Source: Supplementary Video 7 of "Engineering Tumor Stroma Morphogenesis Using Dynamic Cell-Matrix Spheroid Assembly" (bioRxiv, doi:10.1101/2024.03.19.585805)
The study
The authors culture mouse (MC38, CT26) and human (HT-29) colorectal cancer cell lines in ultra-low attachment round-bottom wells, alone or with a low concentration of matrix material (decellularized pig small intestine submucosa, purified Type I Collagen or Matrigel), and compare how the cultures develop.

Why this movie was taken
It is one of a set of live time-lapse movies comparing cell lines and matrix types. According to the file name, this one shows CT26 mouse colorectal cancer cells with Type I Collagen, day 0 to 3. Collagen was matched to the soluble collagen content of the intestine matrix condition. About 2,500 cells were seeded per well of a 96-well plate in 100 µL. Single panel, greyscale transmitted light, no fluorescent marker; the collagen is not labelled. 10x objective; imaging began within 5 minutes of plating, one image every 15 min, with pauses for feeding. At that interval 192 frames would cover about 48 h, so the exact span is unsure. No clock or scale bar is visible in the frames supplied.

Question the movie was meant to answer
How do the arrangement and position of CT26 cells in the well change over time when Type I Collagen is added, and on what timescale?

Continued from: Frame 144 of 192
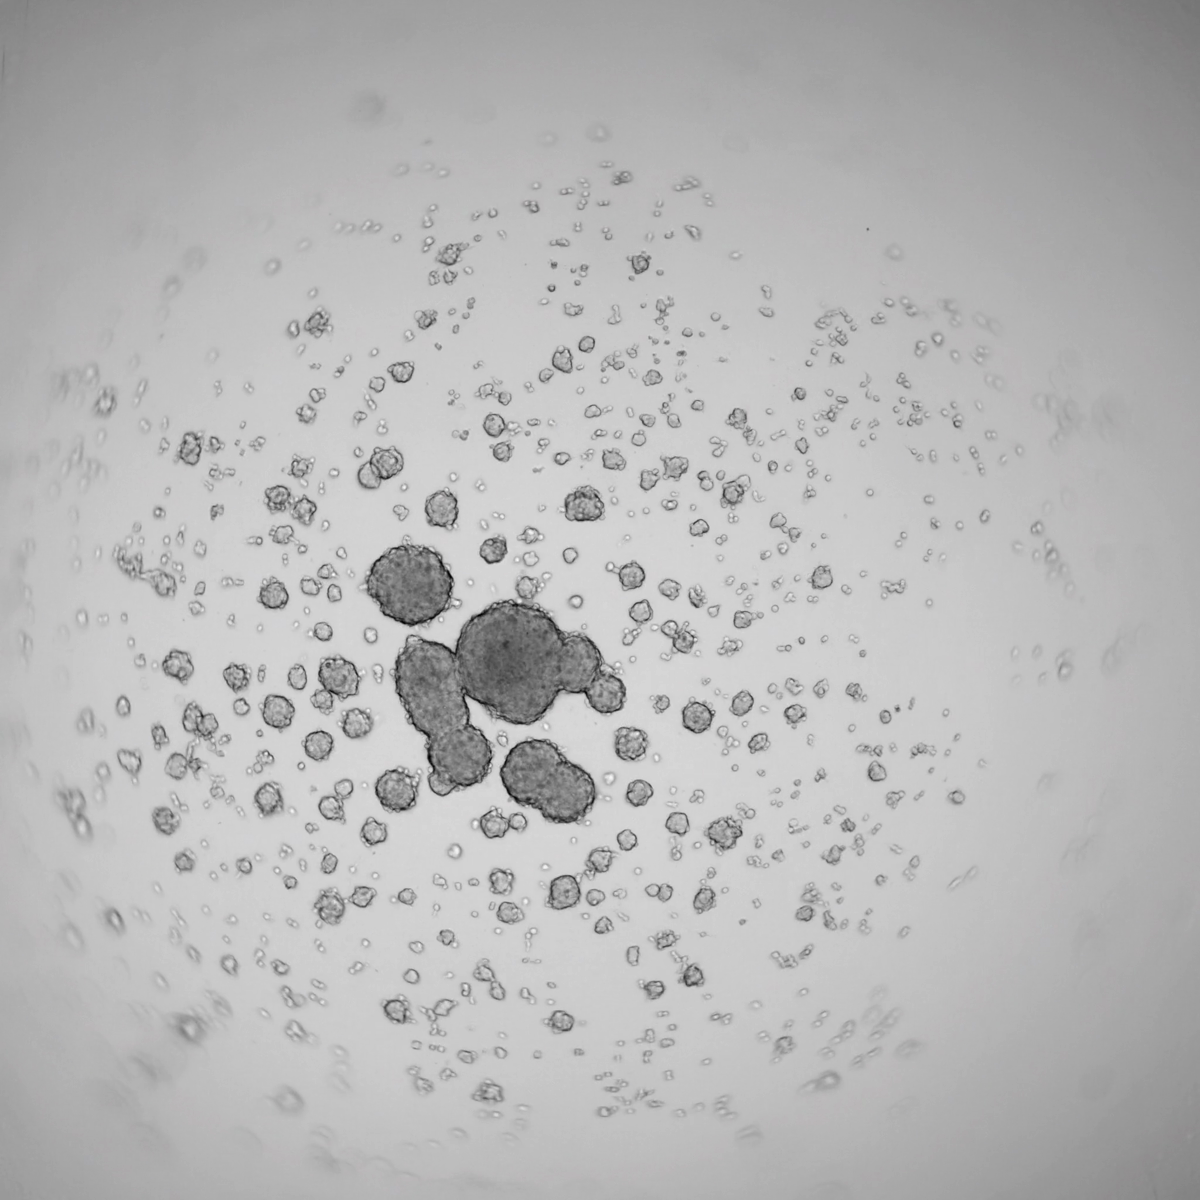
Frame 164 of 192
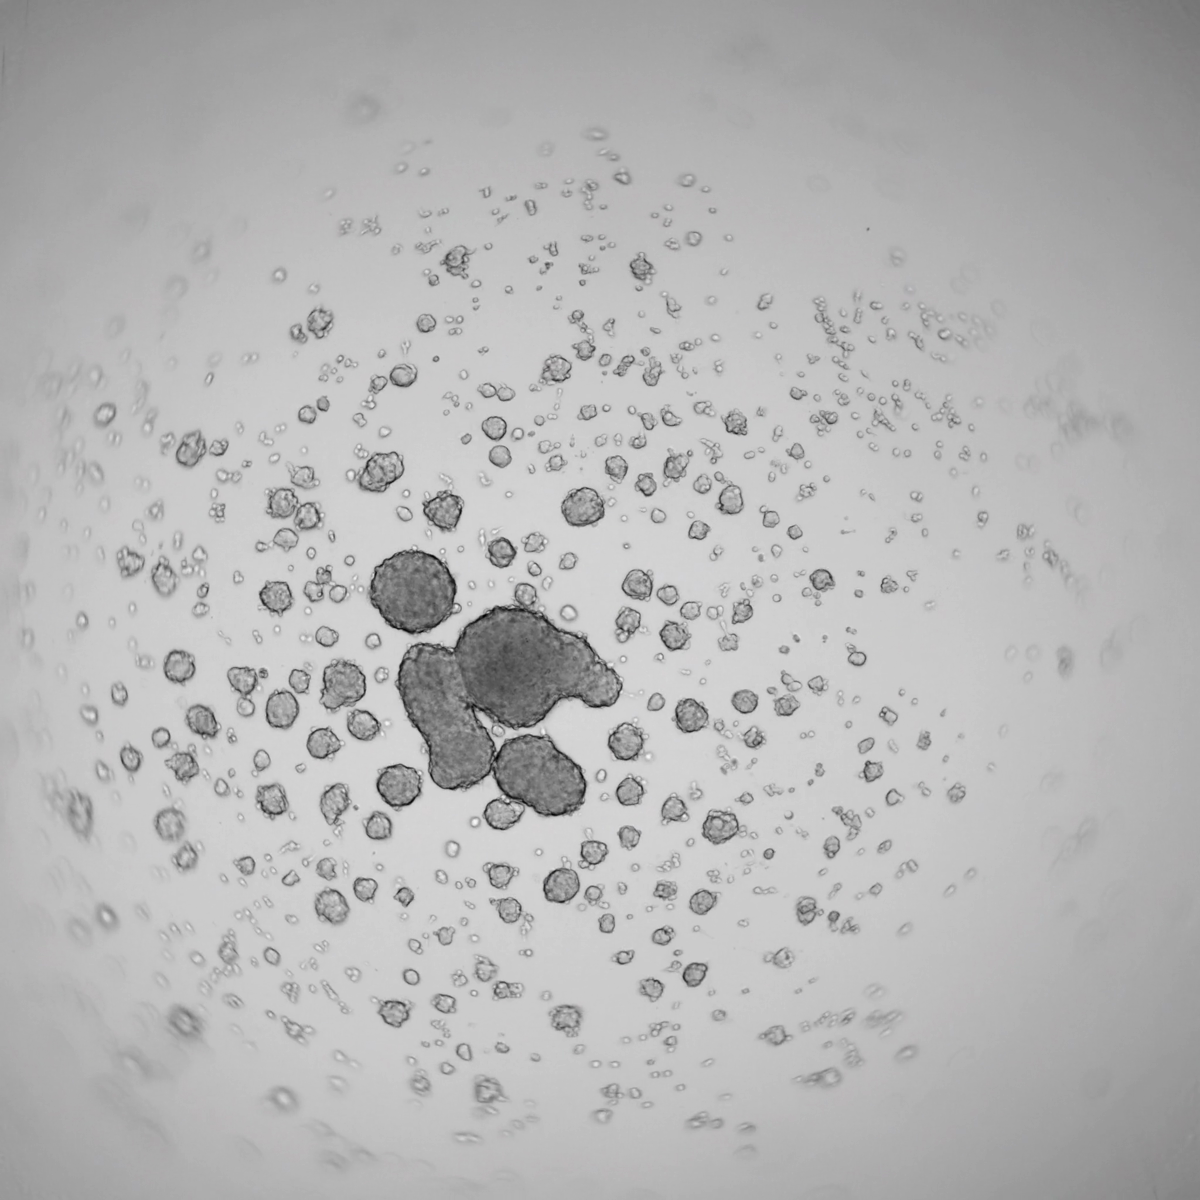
CT26 clumps have turned several held contacts into continuous tissue over about five hours. The small recruit beside the core's side island kept a clear notch through the first half. Its upper side then smoothed, and core, side island and recruit now form one body with a tapering arm and only a shallow dent beneath. The chain has likewise lost its inner seam, absorbed its small cap and filled its waist, becoming a smooth, curved rod. Adhesive contact probably lets cells exchange places while cortical tension erases the clefts.

The fused pair below the core rounded into an oval and drifted toward the chain's lower end, which it now appears to touch. Two small clusters beneath it merged and moved up close to it. The bean–core contact has lengthened, but its boundary remains visible, so mixing there still lags. The upper island stays round and separate, though it has edged more than half a cell width toward the others.

Gathering is now measurable across the slopes: clusters move inward by about 0.6 cell widths beside the core and only 0.2 farther out. Simple sliding should be faster on the steeper outer wall. A pull centred on the large masses fits better, and in other systems contracting cells displace collagen hundreds of micrometres away (PMC6478854, PMC3382645). The collagen here is unseen, so this remains an inference.

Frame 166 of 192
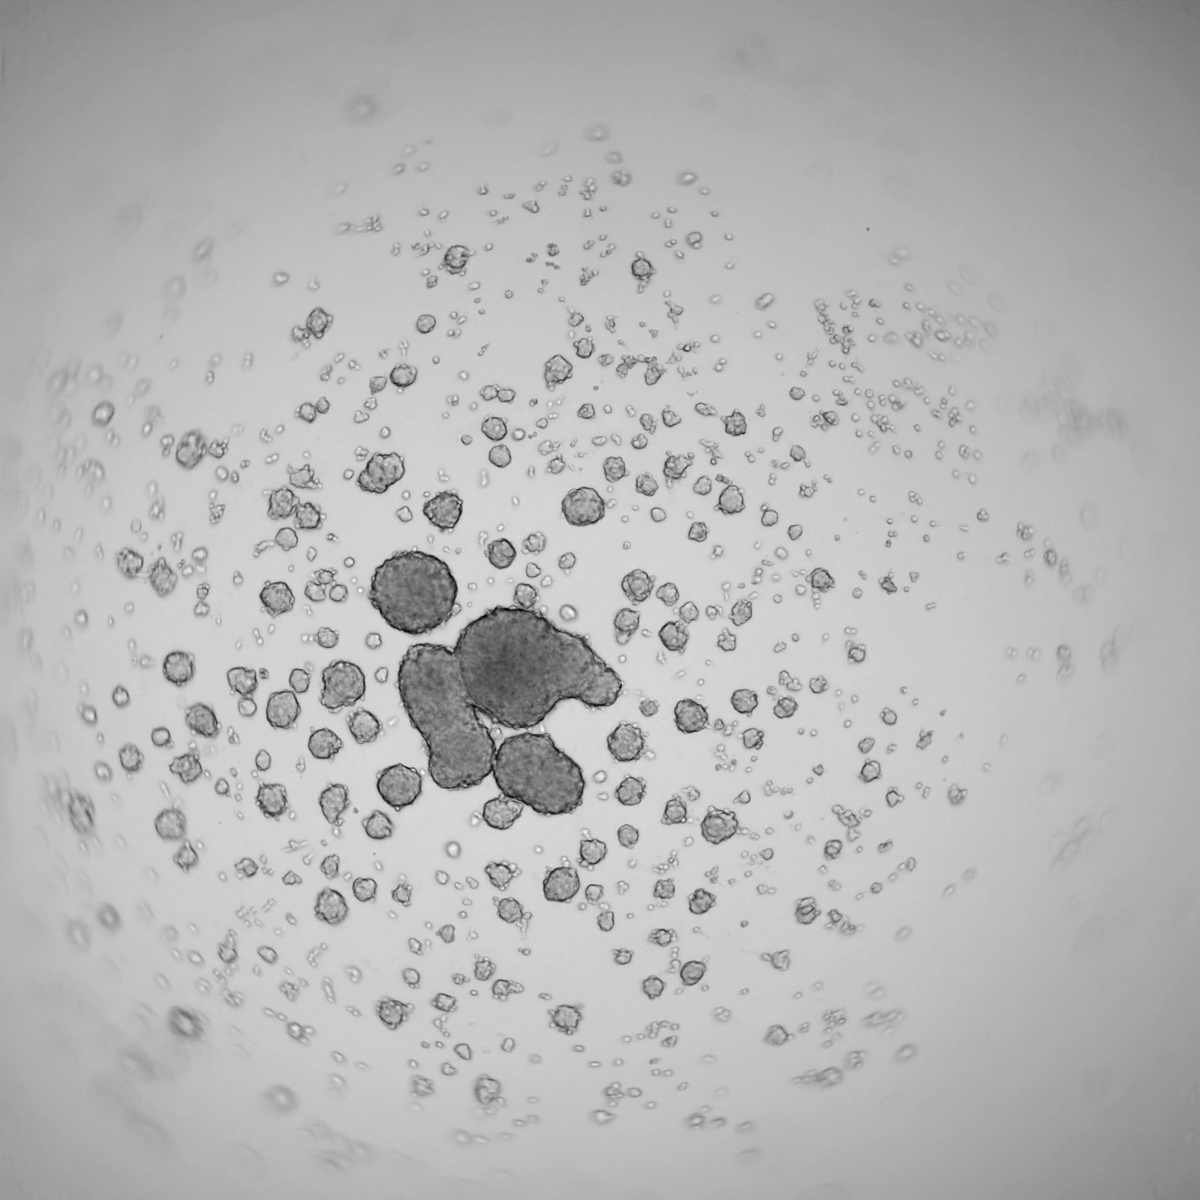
CT26 masses are essentially holding their arrangement over this half hour, which fits thick tissue that needs hours to rearrange. The bean still meets the core along a sharp boundary, the core's arm keeps its taper, and the upper island remains round and separate. The fused oval below the core stays against the chain's lower end, perhaps a touch closer to the core, and the small cluster beneath it remains in place. These contacts are therefore stable, but tissue mixing across them is too slow to see here.

The faster changes are on the slopes, where single cells and small groups have shifted among themselves and a few knobbly clusters look rounder. Small bodies have fewer contacts to hold them and less tissue to reorganise, so weak adhesion, cell motility or medium movement could account for this. They show no shared inward direction, so no collagen-borne pull across the whole population is evident. Focus was lost midway, so the order of these small shifts is unknown.

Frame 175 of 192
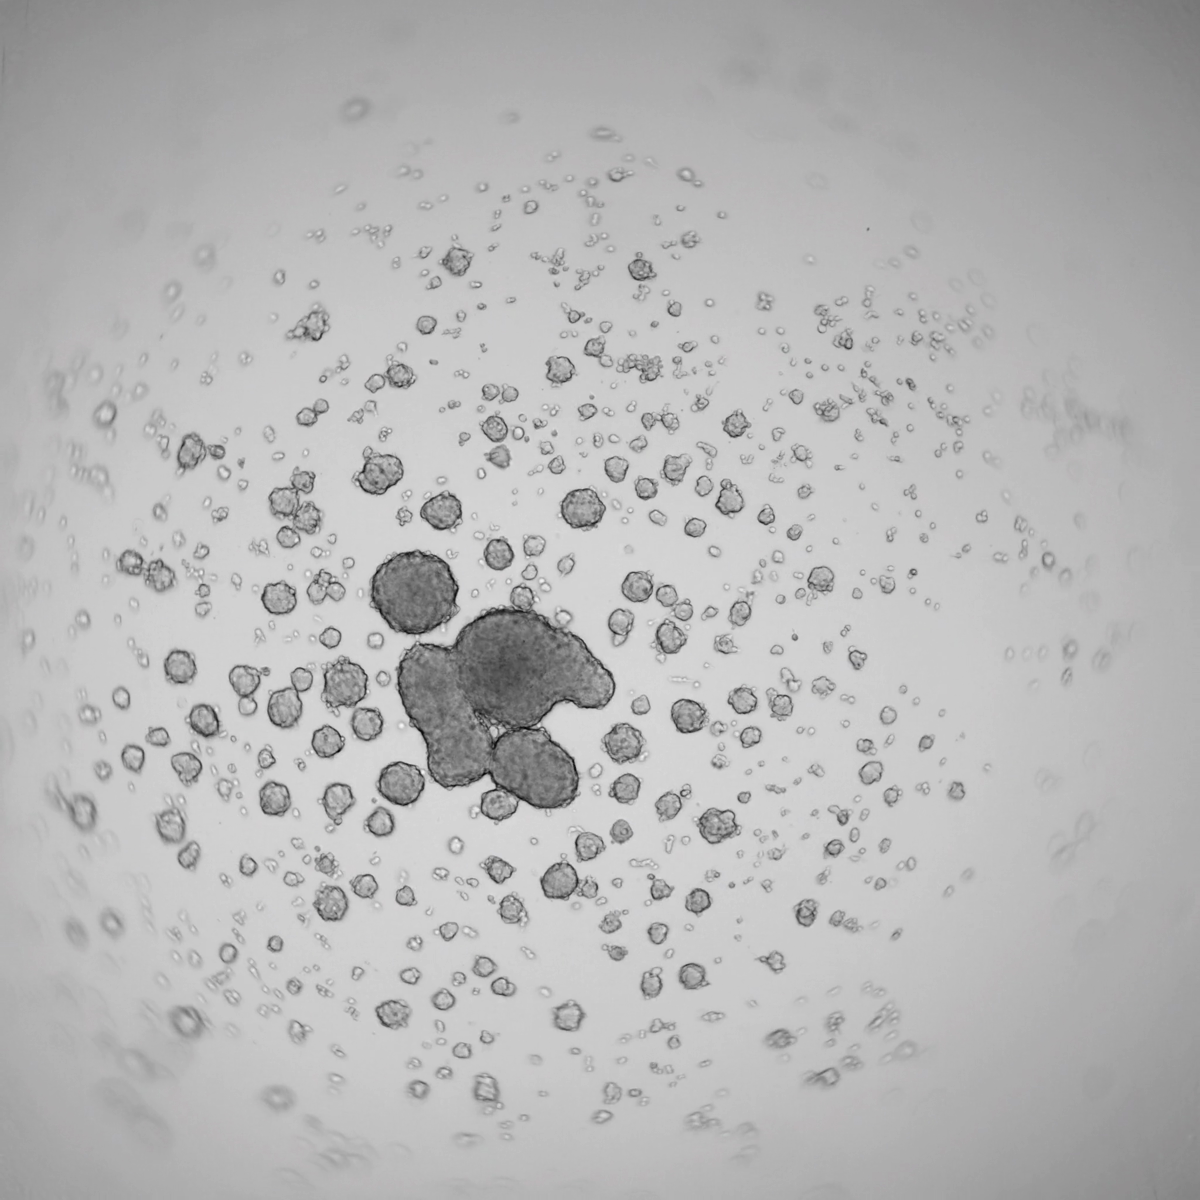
CT26 cells in the bean and core are starting to join into one tissue, ending the long lag in which their contact held without visible mixing. Over about two and a quarter hours, the boundary between them faded gradually along its upper part and the notch at its top became shallower. Adhesive contact has probably spread far enough for cells to exchange places under cortical tension.

The fused oval also moved up steadily to the core's underside, where they now appear to touch. Core, bean and oval nearly enclose a shrinking cleft containing small cells, which may help bridge it. The core's arm has become broader and blunter as its neck fills.

Many nearby clusters on opposite sides shifted slightly inward, so weak gathering continues even though the previous half hour showed no shared direction. Downhill settling or tension in unseen collagen could cause this. The upper island remains round and separate, so the pull is still insufficient to collect everything.

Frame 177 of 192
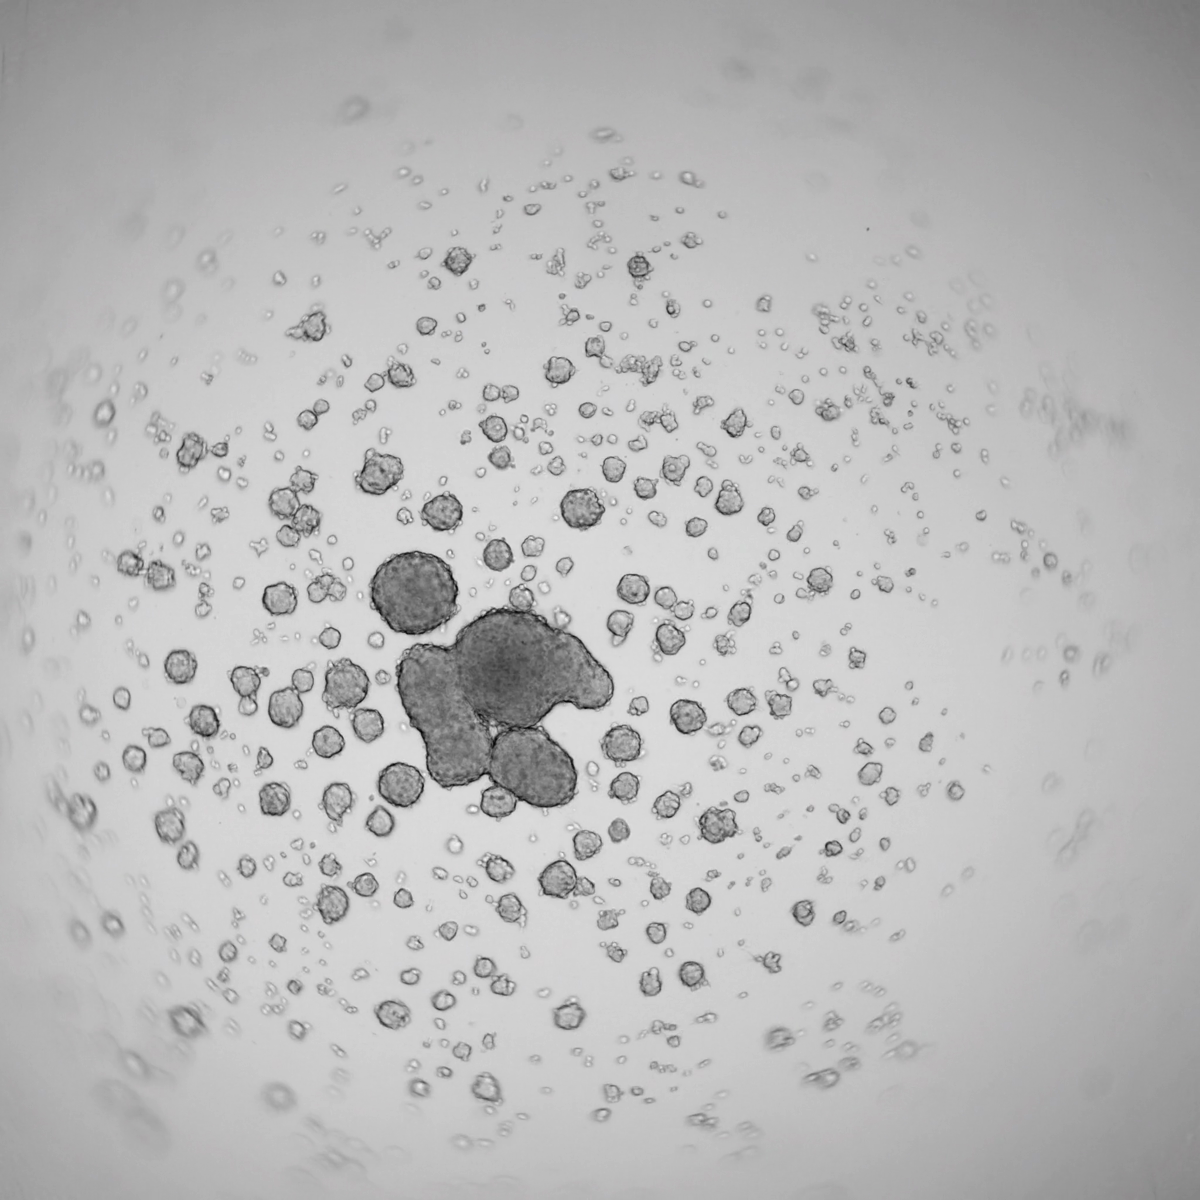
CT26 masses largely hold their arrangement over this half hour, with the core group making at most a small further step. The oval is pressed slightly closer to the core's underside, so that contact has persisted and may be spreading, but a distinct boundary still separates them. The cleft between core, bean and oval is a little tighter and still contains small cells. The bean–core seam remains faint above and clearer below, as expected if cells exchange neighbours across a thick join over hours.

Some small clusters below and beside the core have edged inward by a fraction of their own width, while others hardly moved. Downhill settling or weak pull through unseen collagen could explain this, but it is too slight to choose between them. One loose cluster above the core has also become rounder in place, consistent with local compaction. The upper island stays round and separate across its narrow gap, so proximity alone has not been enough to start fusion.

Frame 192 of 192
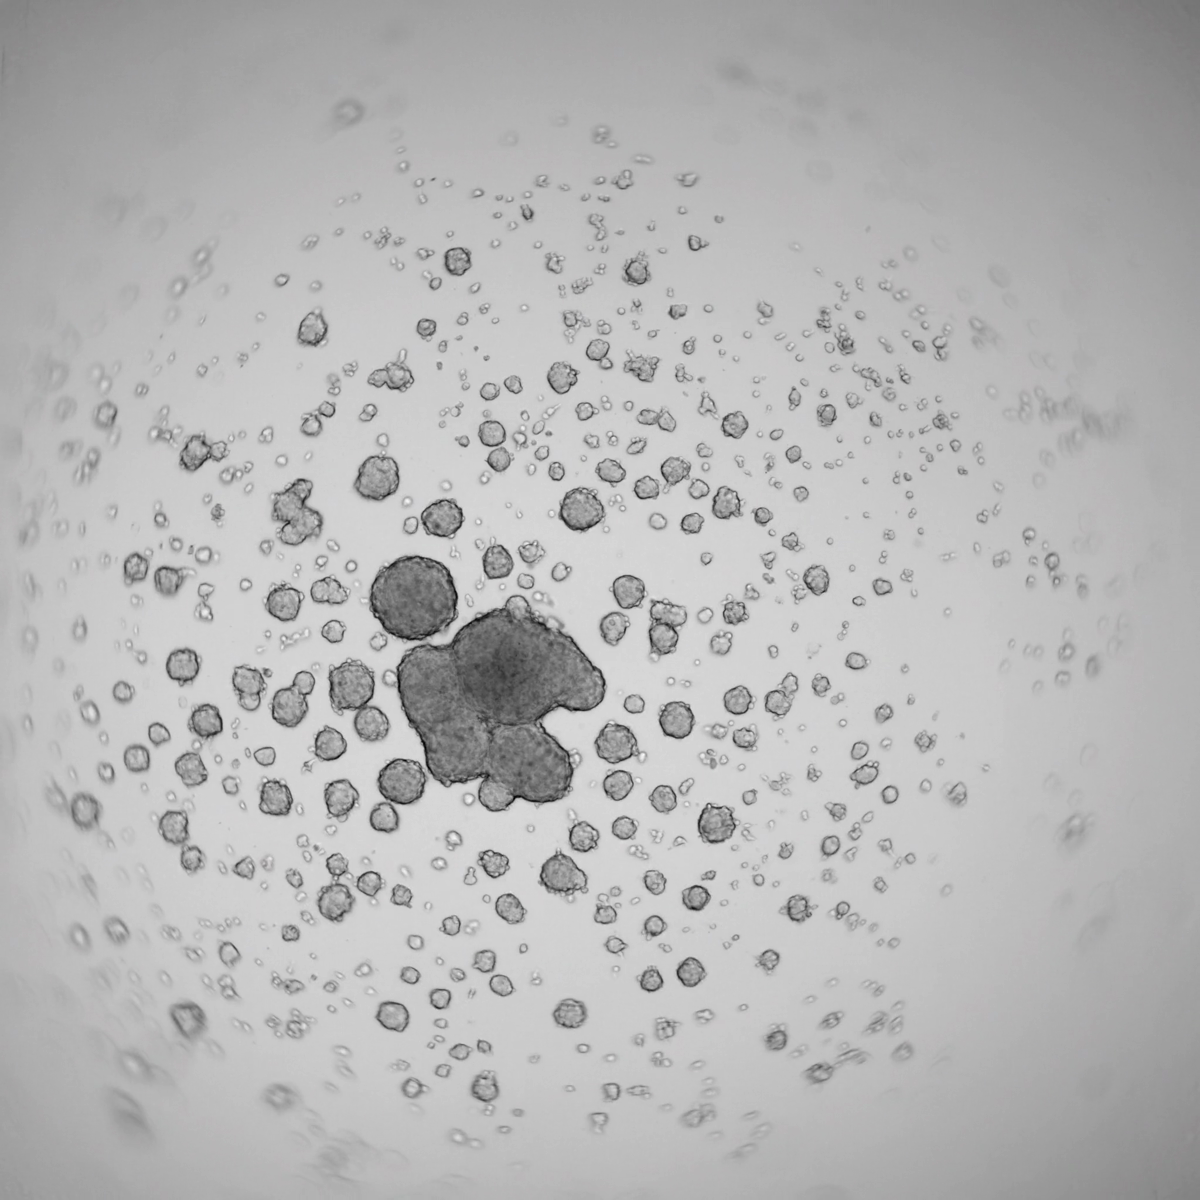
CT26 cells in the core, bean and oval have joined into one lobed mass, so the contacts noted earlier have become broad tissue junctions. Over about three and three quarter hours, the cleft between them closed to a faint seam, mostly in the first half, while the oval pressed into both neighbours. The core's arm drew in slightly, and the small cap beneath the oval is being incorporated. Spreading adhesion and cell exchange under cortical tension would explain this, though visible seams and the deep notch between arm and oval show that rounding is unfinished.

Away from the core, a row of small clusters fused into a curved, lobed body, and another knobbly clump became round. Clusters on all sides crept inward, most beside the core and least far out, which fits a pull centred on the mass better than simple sliding. The upper island is still separate, but its gap to the bean and core has narrowed to less than a cell width, so it may be the next to join.

By the end, about 48 hours if the stated interval holds, one irregular mass sits among many small spheroids. In the companion well without matrix, CT26 cells formed a single clump within about 6.5 hours and a single round spheroid well before this time, with bare slopes. Added collagen is therefore associated with delayed, incomplete collection, probably because it holds cells and clumps where they land, although there is only one well of each.

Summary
CT26 cells cannot grip this well's coating, so gravity, adhesion, cell tension and the added collagen set their arrangement. Times assume 15-minute intervals. Dispersed rounded cells (0 h) settled into a loose sheet within about 0.5 h, too fast for crawling, but many stayed on the slopes. By 6.5 h the sheet had become branching, cohesive strands, and some slope cells had put out thin processes. The strands broke into a core and islands by about 9 h, which compacted and rounded by 15–25 h, as expected when actomyosin tension acts on adhesive cells. In one case a slender cellular bridge spanned a gap and shortened before two islands met (about 16–23 h). From about 25 to 31 h islands fused into a bean-shaped body and chain, and a side island joined the core. By 47.75 h core, side island, bean and oval formed one lobed mass with visible seams, beside a separate round island whose gap was closing. Slope cells meanwhile built many small spheroids that grew, probably by division, and drifted inward by about two cell widths near the core and one farther out between 25 and 47.75 h. Collagen was unseen, so how it acts remains inference.

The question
The movie shows the arrangement and its timing clearly: settling by 0.5 h (frames 1–3), local clumping by 6.5 h (frame 27), compact islands by 15–25 h (frames 62–101), and stepwise fusion from about 25 h to 48 h (frames 101–192). Position changed in two ways: an early rapid descent, then slow approaches between neighbours with a weak general drift inward. The population never collected into a single spheroid.

The companion movies show what is unusual. CT26 cells without matrix packed into one disc by 0.5 h, formed one clump by 6.5 h and a single round spheroid by about 24–31 h, with bare slopes. With Matrigel they also formed one compact body by 6.5 h, with a few stragglers. With the intestine matrix they stayed in several separate bodies. Collagen is thus associated with slower, incomplete gathering, probably because it anchors cells and clumps to each other's surroundings or to the wall. The initial strand formation does not need it, because matrix-free cells do the same. MC38 cells with collagen made one main spheroid by about 18–24 h amid scattered small clusters, so the effect depends on cell line. Each condition is one well, the collagen is unlabelled, and feeding pauses leave exact times uncertain.

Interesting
First, large bodies can touch for hours before mixing. Bean and core abutted by about 32.5 h, yet their seam faded only around 43.5 h, whereas small recruits merged within about 5 h. Slow rearrangement or a collagen-rich surface could delay mixing; in other spheroids, fusion also departs from a simple liquid-drop model, perhaps through matrix remodelling (PMC7387529). The lag is fairly certain, its cause is not. Two-colour CT26 cells with labelled collagen, with and without a myosin inhibitor, would test this.

Second, the inward drift of slope clusters is strongest beside the core, falls with distance and does not depend on cluster size. Simple downhill sliding should be faster on the steeper outer wall and for larger clusters. A contractile pull centred on the core, carried by collagen, is the better guess, with moderate confidence. The upper island moved the same way, by about a cell width, although a cellular bridge to it formed and failed near 24–25 h. Labelled collagen, or cutting the matrix between core and clusters, would test it.

Third, small slope spheroids grew. Slope clusters covered about 2.5 times more area at 40.75 h than at 6.5 h while their number stayed near 200, and isolated compact ones widened by about a fifth in area over the last 11 h. The upper island gained about a tenth between 30 and 42 h. Division is the likely cause, with recruitment adding to it. Confidence is moderate, since only projected size is visible. EdU labelling, cell tracking and volume measurements would separate these.

